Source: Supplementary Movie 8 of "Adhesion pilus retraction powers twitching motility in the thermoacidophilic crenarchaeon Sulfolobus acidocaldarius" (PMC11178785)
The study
The authors film live, heat- and acid-loving archaea of the order Sulfolobales on glass at their growth temperature, track single cells automatically, and ask how surface-attached cells behave and whether type IV pili (thin surface filaments) play a part. Most of the work uses Sulfolobus acidocaldarius and its deletion mutants.

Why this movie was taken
To look at related species that also carry adhesion pilus genes. Unlabelled cells are imaged by differential interference contrast at 75 °C, 1 frame per second for 5 min. Top left: text and clock only. Top right: Saccharolobus solfataricus P2 (labelled S. solfataricus). Bottom left: Sulfolobus islandicus M16.4 (labelled M16). Bottom right: S. islandicus REY15A. Coloured lines are software tracks, one colour per cell; colour has no other meaning. Low-quality tracks, merged cells and cell-cell interactions were removed, so not every cell has a track. Scale bars 5 µm.

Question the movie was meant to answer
How do surface-attached cells of each strain behave over 5 min, and do cells or strains differ?

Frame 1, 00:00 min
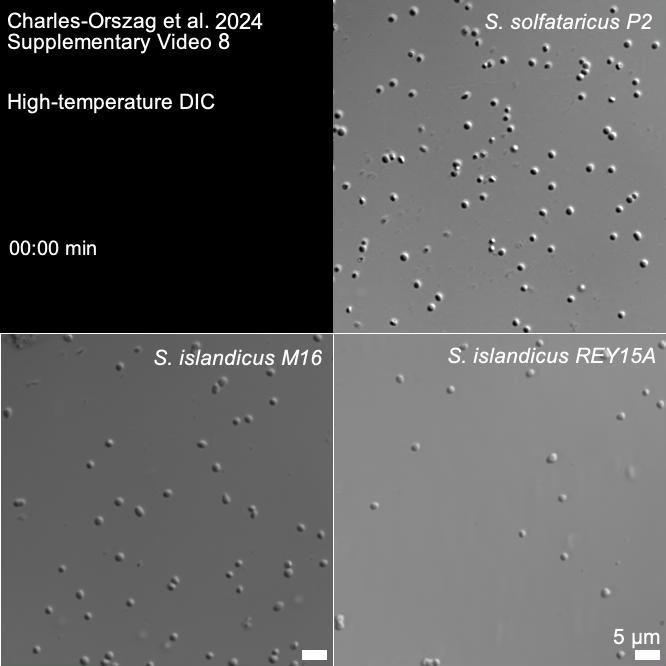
These are Sulfolobales archaea, cocci about 1 µm across, whose single membrane is encased in a protein S-layer and which live in hot acid; at 75 °C their enzymes and motors should be fully active. In related species, filaments of the type IV pilus family extend through the S-layer: archaella rotate for swimming, adhesion pili hold cells to surfaces, and UV-induced pili bring cells together. Bacterial type IV pili can also pull cells along when a dedicated ATPase, often PilT, drives retraction. Archaea lack a clear PilT counterpart, so whether their adhesion pili only anchor cells or also move them is the question here. Directed, stop-and-go paths would suggest active pulling, whereas jitter around a point would suggest passive tethering.

At time zero, all three strains have cells lying at the glass, mostly single and sharply focused, with some pairs and small groups. A few elongated or two-lobed cells may be dividing or simply touching. Fainter, blurred cells probably sit above the focal plane, perhaps loosely held. S. solfataricus is densest, M16 intermediate and REY15A sparsest, which could reflect adhesion or just loading density. No tracks have accumulated, so motility cannot yet be judged.

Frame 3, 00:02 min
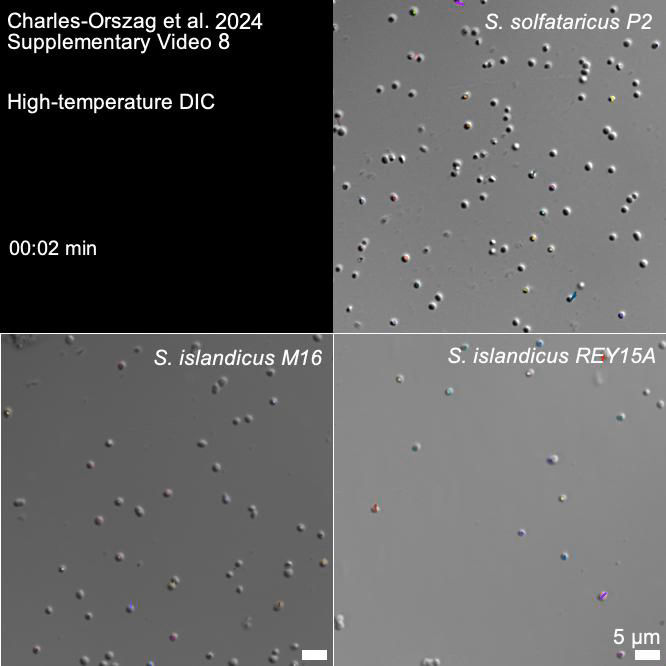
Most cells in all three strains are held at the glass, and some are already shifting in place. The clock evidently counts minutes and seconds, so only 2 s have passed. A free 1 µm cell in water at 75 °C should diffuse roughly 2-3 µm in that time, yet most cells stay within a fraction of their diameter, so something restrains them, probably adhesion pili or direct S-layer contact.

Some cells do move farther: one tracked M16 cell and a few S. solfataricus cells shift by up to about a body length, and a REY15A cell by slightly less. Such steps could reflect pulling or slack in a passive tether. The long track between two neighbouring S. solfataricus cells may be a tracking swap, since neither moved that far.

In REY15A, blurred, streaked cells appear in different places each second, so at least some are unattached, swimming or carried by flow, rather than loosely held as I suggested.

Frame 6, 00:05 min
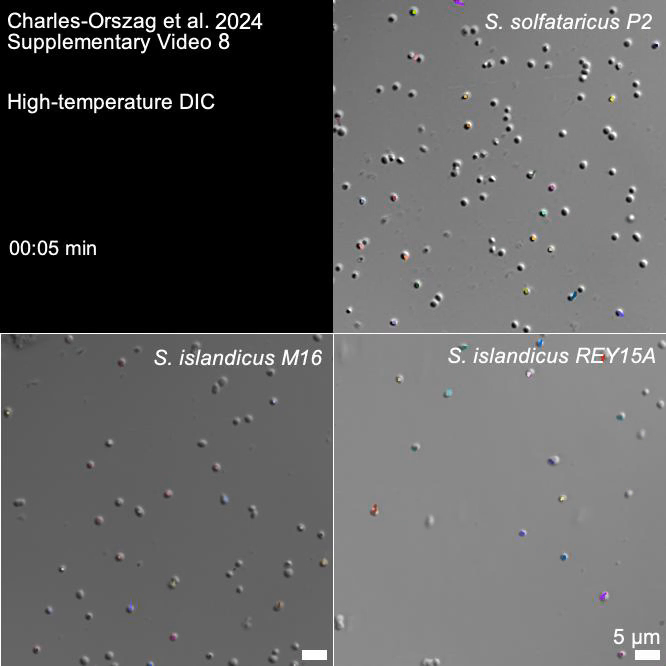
Some S. solfataricus cells now show directed movement along the glass, while M16 cells remain almost fixed. One untracked S. solfataricus cell in the middle of the field travels about 4-5 µm in 3 s, in three roughly aligned steps that lengthen from about 1 to nearly 2 µm. Free diffusion could cover that distance, but the consistent heading and steady focus suggest pulling along the surface. Neighbours do not follow, so the whole surface has not shifted, but anchored neighbours would also resist a current that carries a loosened cell. Pilus extension, attachment and retraction is therefore a reasonable guess, though three steps cannot prove it.

Other S. solfataricus cells shift by 1-2 µm, and two cells in a triplet draw together and then separate, so at least some contacts are reversible. Many neighbours merely jitter, so behaviour differs within the strain.

In REY15A, attached cells make only small displacements while blurred cells keep passing. One newly arrived, fairly sharp cell may be landing.

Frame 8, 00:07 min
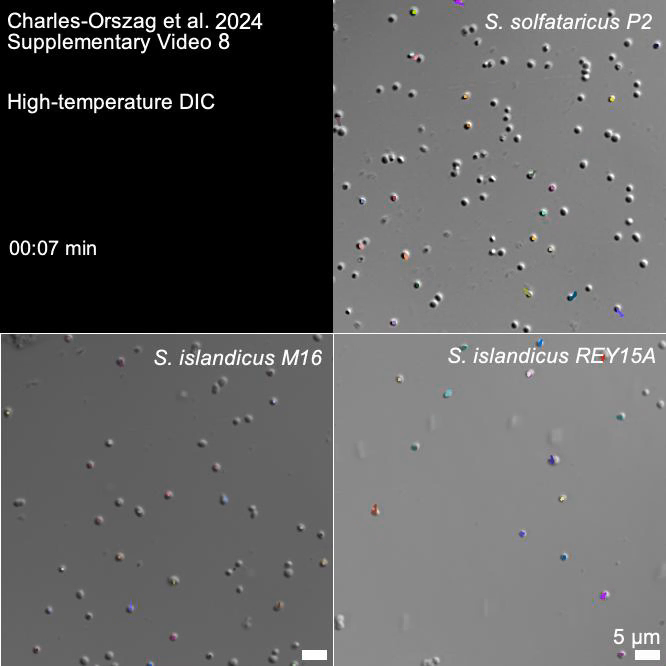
A few S. solfataricus cells move in bursts while most neighbours hold their place, which fits intermittent pulling better than a uniform drift. The untracked cell that was crossing the middle of the field jumps about 3 µm in the first second, its longest step yet, then barely moves in the next. Another leaves a tracked, stationary neighbour, opening a gap of more than a body length, so this contact too is loose or reversible. Others shift by about 1 µm in different directions, arguing against flow as the common cause. Pilus attachment and retraction could explain this, but slack tethers or brief detachment remain possible.

M16 cells still mostly jitter, apparently firmly anchored.

In REY15A, tracked cells stay near their anchor points as blurred cells pass. The passing cells share one streak direction, so flow probably carries them, although swimming is not excluded. The possible landing I noted did not last: the fairly sharp cell is gone within a second, suggesting no stable attachment formed.

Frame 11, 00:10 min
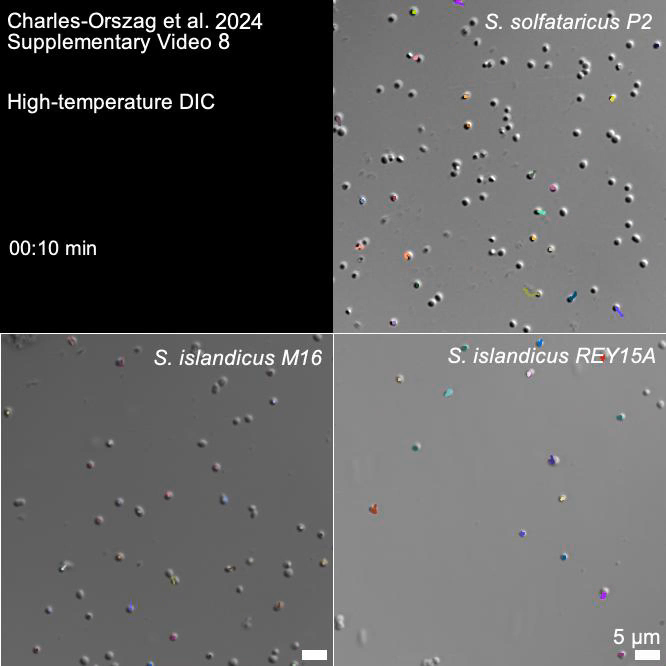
Not every M16 cell is firmly anchored, which corrects my earlier reading. One M16 cell holds still beside its close neighbour for 2 s and then, within the last second, lies about 2 µm farther away, while that neighbour shifts by less than 1 µm. It is slightly weaker in contrast at the new place, so it may be letting go of the glass rather than being pulled along it. Two others move by roughly half to one body length. What looked like one elongated M16 cell now resolves into two bodies. Division within 3 s is unlikely to explain this, so two touching cells probably pivoted or shifted, though a new arrival is possible. Most M16 cells still jitter in place.

In S. solfataricus, a tracked cell extends its path by about 2 µm, and two others move about 1 µm in opposing directions, one tracked and one not. Many neighbours hold still, and a chain of touching cells bends without dispersing, so its contacts are flexible. This patchiness fits pili on individual cells attaching and pulling, but partial release of tethers could produce similar steps.

REY15A's attached cells again move only slightly, while passing cells come and go without staying.

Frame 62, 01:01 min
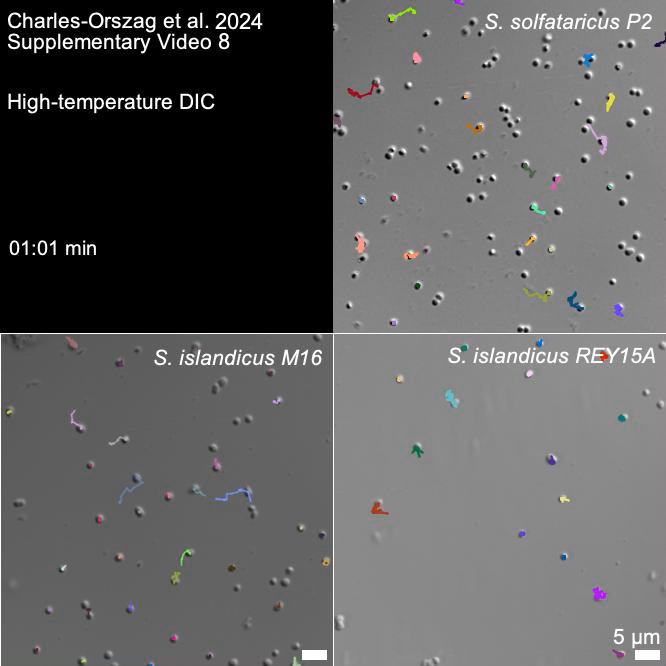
Surface-attached cells now separate into travellers and anchored cells, and M16 corrects my earlier picture of mostly fixed cells. Over the past 51 s several M16 cells crawled about 3-7 µm along bent or stepwise paths, while most neighbours stayed within a body length. One M16 cell shows stop-and-go movement directly: it held its place for over 30 s, then covered nearly 6 µm in about 15 s, and is now nearly still again. Pilus retraction could explain such a trip, although release of a tether followed by diffusion remains possible.

In S. solfataricus, about 40% of the cells that can be followed through the interval moved more than 1 µm. The surface also gains a cell: one appears sharply focused near an attached cell within one second, moves up to another neighbour and stays. The straight track drawn to it is an identity swap, because the tracked cell where that line begins kept its place. Small groups have also rearranged, so contacts remain flexible.

REY15A cells mostly keep their original sites. A few really shift by up to about 3 µm, but the thin straight arms on other tracks point at blurred cells passing at that moment while the attached cell stays put, so they do not show pulling. Blurred cells still pass without joining them.

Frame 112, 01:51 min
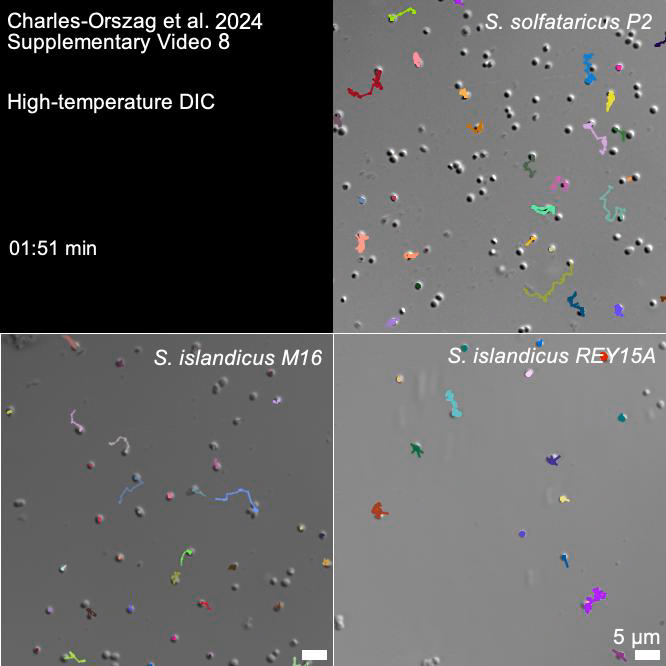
Displacement is now building up into real relocation, including in REY15A, which I had described as mostly keeping to its sites. Two tracked REY15A cells extend their paths to about 5-6 µm, shuffling in small steps. Most other attached REY15A cells stay within about half a micrometre; their new star-like arms again appear when a blurred cell passes, so they are tracking errors rather than excursions. Passing cells still do not visibly settle.

In S. solfataricus, one tracked cell advances about 7 µm along a bent path, some 3 µm of it in the last 10 s. A cell that had only jittered until 01:01 has travelled roughly 7 µm and now shuffles locally, so anchoring is a temporary state. Another closes on its neighbour until they touch, and one of the two later leaves; the parallel lines there may mix their paths. A five-cell group has loosened.

M16 travellers add a few micrometres in bent paths, while most neighbours stay put.

Reversals fit pili attaching, pulling and releasing one after another. The S. solfataricus movers nevertheless lean weakly toward one shared heading, so slow flow acting on loosened cells, or repeated tether release with diffusion, is not excluded.

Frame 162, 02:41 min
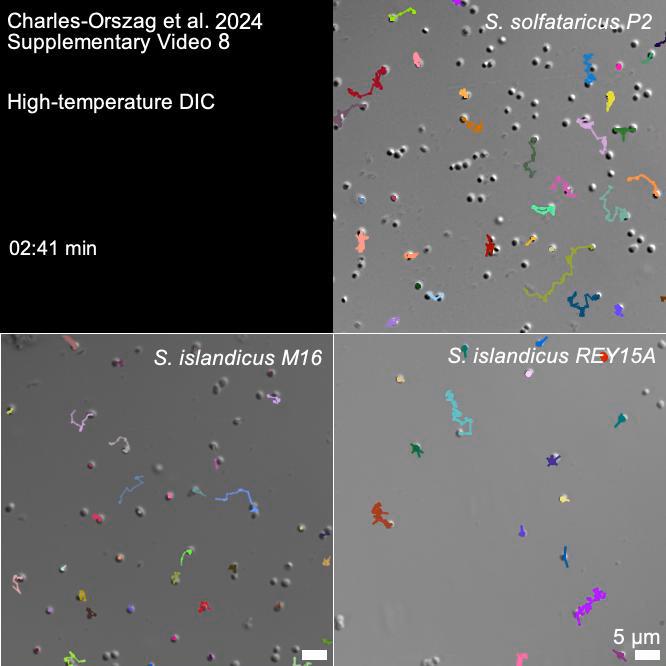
Cells keep switching between anchored and travelling states, now in both directions. An S. solfataricus cell that had only jittered until 01:51 has since covered roughly 6 µm along a curved path. Several earlier travellers, including M16's longest, have barely moved in 50 s.

One S. solfataricus cell shows the switch directly: nearly still for about 4 s, it moves roughly 3 µm, mostly within one second, then holds its new place for 5 s. Such a burst and firm stop could be one pilus retracting and the cell re-anchoring, although tether release, brief diffusion or drift, and recapture remain possible. Nearby cells stay put, so the surface as a whole did not shift.

A compact S. solfataricus cluster has straightened into a chain without dispersing, so its contacts remain flexible.

In REY15A, one cell's path now spans about 10 µm. It holds for several seconds, drops about 2 µm within 2 s, holds again, then moves about 2 µm nearly at right angles, as expected if a pilus on another side takes the load. Its neighbours, apart from two other travellers, keep their sites; the new arms on their tracks follow passing cells. M16 adds mainly short, bent paths, and a few cells occupy spots that were empty at 01:51, having either crawled in or landed.

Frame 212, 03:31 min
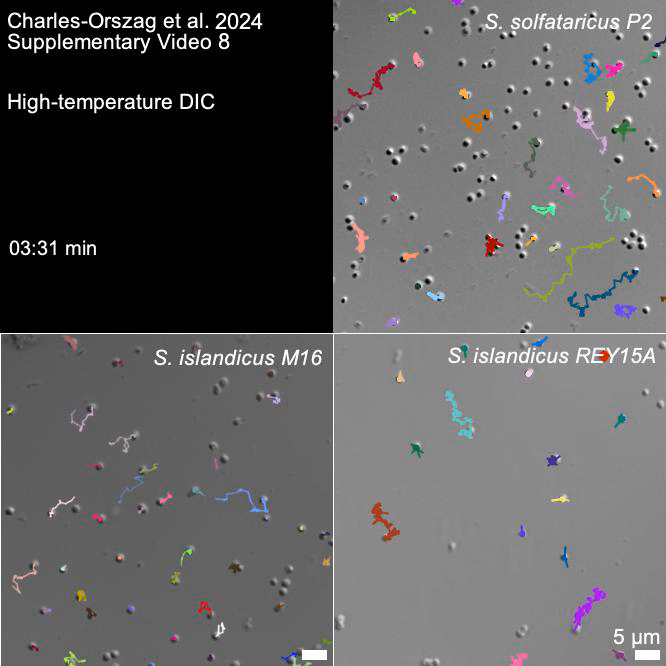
Travelling S. solfataricus cells now cross the glass and may also gather there. One tracked cell that had been looping locally makes roughly 9 µm of net progress in 50 s on a jagged but persistent heading, slowing to about 2 µm in the last 10 s. Repeated pilus pulls could do this, but the other long-distance traveller heads much the same way, and so, loosely, do most S. solfataricus movers. A shared bias, such as slow flow acting on cells between tethers or a temperature gradient, could therefore set the heading, and persistence alone does not prove pulling. That other traveller advances about 4 µm to the edge of a group, where its track ends, probably because it joined that group and was filtered out. Elsewhere a loose cluster has assembled, while the four-cell chain has partly dispersed, so my emphasis on chains holding together was too strong.

In M16, several cells add bent paths of about 3-5 µm, mostly before the last 10 s, while most neighbours stay put.

In REY15A, the travellers move 1-3 µm; one makes an abrupt step of more than 1 µm within a second and then stops. The remaining attached cells barely move, and the new arms drawn on them come from passing cells.

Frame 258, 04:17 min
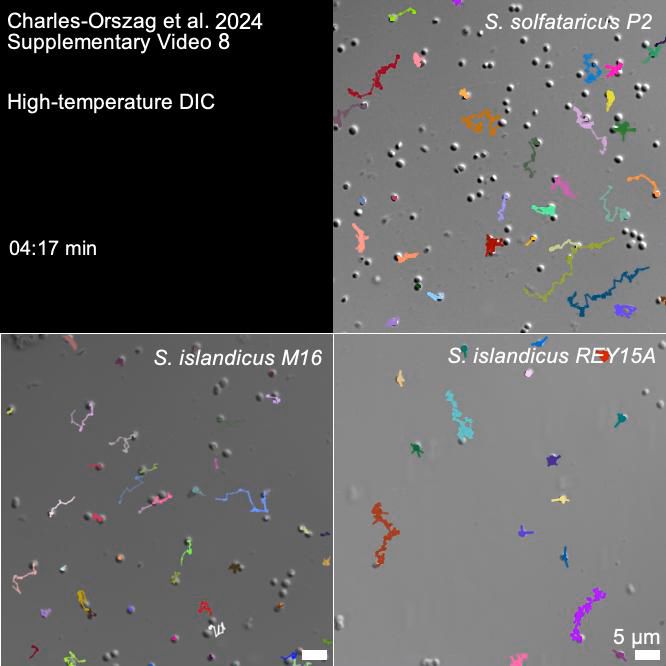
Attached cells keep relocating by short trips between long stays, and REY15A now shows this clearly. One REY15A cell turns from its earlier heading and adds about 6 µm, some 2 µm of it in the last 10 s, with pauses and small reversals on the way. A sharp turn could mean that pili on another side of the cell took the load, although release and recapture could also redirect it. Another traveller adds about 2-3 µm, and most REY15A cells hold their sites.

In S. solfataricus, a cell that had stayed local travels about 5 µm, then pauses, while a looping cell moves another 3-4 µm. A loose group of about five has broken up as cells elsewhere form a loose column, so the gathering I noted is temporary. The persistent traveller adds about 2 µm in 3 s, then vanishes from sharp focus within one second and does not reappear at its track's end, so it has probably let go of the glass. Attachment can therefore end while a cell is moving.

Two M16 cells make trips of roughly 3-5 µm, mostly before the last 10 s, amid largely stationary neighbours. The strains share this mixed behaviour, though the pilus mechanism remains unseen.

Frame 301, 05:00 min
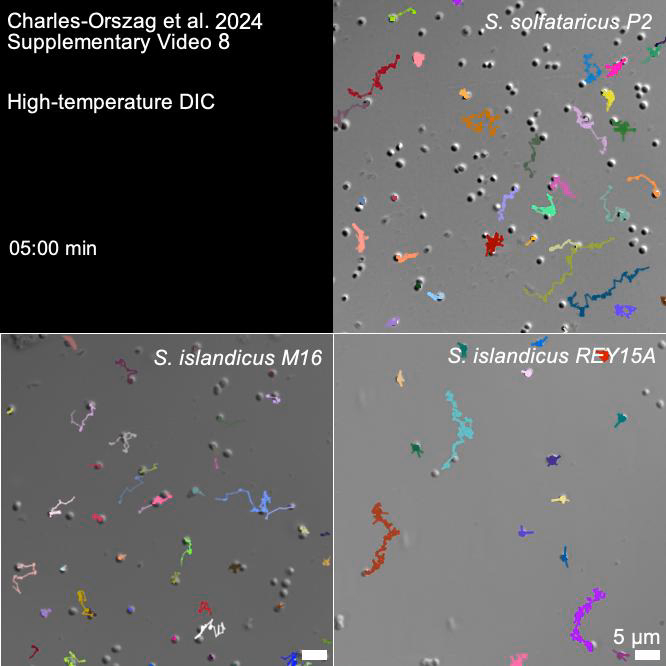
The attached cells keep switching between holding and moving to the end, and surface attachment is still being gained. In REY15A, one cell that had worked locally before 04:17 travels about 4 µm on a new heading and then stops. Soon afterwards another cell appears, sharply focused, about 4 µm from it within one second and holds that place to the end, the clearest landing in this strain. The track then hooks toward the newcomer, but the first cell has not followed. Two other travellers add 2-3 µm, while most neighbours keep their sites.

In M16, several cells make trips of roughly 3-5 µm, including one that had held its place for about 100 s. In S. solfataricus, most moves are 1-3 µm with a few longer, and a compact group loosens. S. solfataricus movers again lean toward a common heading while stationary cells show no drift.

All three strains therefore include travellers and near-stationary cells. Repeated pilus attachment, retraction and release probably explains the stop-and-go and turning paths, with some outside bias on direction, but unlabelled wild-type cells cannot show that pili are required; pilus mutants could test it.

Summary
Attached Sulfolobales cells probably move by repeatedly extending, attaching, retracting and releasing adhesion pili, although no filament is visible. From 00:00 to 00:07 most cells of all three strains stayed within a fraction of their diameter, so something restrained them, while some S. solfataricus cells already moved in bursts of 1-3 µm. By 01:01 S. solfataricus and several M16 cells had left bent, stop-and-go paths; one M16 cell held for over 40 s, moved nearly 6 µm in about 15 s, then held again. In REY15A three cells travelled stepwise, ending roughly 12-14 µm from their starts, while the other attached cells barely moved. At 03:31 one S. solfataricus path spanned about 20 µm. In the M16 kymograph two touching cells shift about 2 µm near 02:52; one then holds for about 100 s while the other shifts abruptly between holds. Cells also join and leave: one lands in S. solfataricus just before 01:01 and one in REY15A near 04:42, and a traveller vanishes near 03:35. Tether release, drift and recapture could produce some steps.

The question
The movie answers this partly. Cells within each strain differ: some stay anchored and some relocate in bursts, and single cells switch between these states. Over intervals of about 50 s, roughly 26-41% of S. solfataricus cells and 10-23% of M16 cells moved more than 1 µm, against only the few travellers in REY15A. That ranking is tentative, because densities differ and there is one field per strain. The movie cannot show that pili cause the movement. Related evidence supports it: in the same study's S. acidocaldarius movie, aapF mutants jitter locally while wild-type cells and archaellum or UV-pilus mutants travel many micrometres, AapF being the predicted platform protein of the adhesion pilus (PMC11178815). How retraction is powered is less clear, since archaea lack PilT-like ATPases (PMC11178815). Pilus mutants of the strains shown here are still needed.

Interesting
First, S. solfataricus movers share a heading. Over the first 150 s, 31 of 39 cells that moved more than 1 µm went within 90° of one direction, while non-movers showed no net drift, so the surface did not slide. M16 shows no clear bias; the three REY15A travellers end displaced the same way, along the passing cells' streaks. Slow flow acting on cells between tethers, or a temperature gradient, may steer movement that pili power. I am confident in the S. solfataricus bias, not its cause; reversing flow and adding beads would test it.

Second, the star-shaped REY15A tracks are mostly not cell movement. Their arms appear when a blurred cell passes, while the attached cell stays within a fraction of a micrometre. Speeds or path shapes taken from such tracks would overstate REY15A's motility; excluding single-frame excursions would show by how much.

Third, S. solfataricus groups form, bend and disperse within minutes. Contacts are therefore reversible, and some may be made by pili: in the same study's labelled movie of this species, a filament spans two neighbours that later come together. Comparing contact times with simulated random encounters and with pilus mutants would test this.

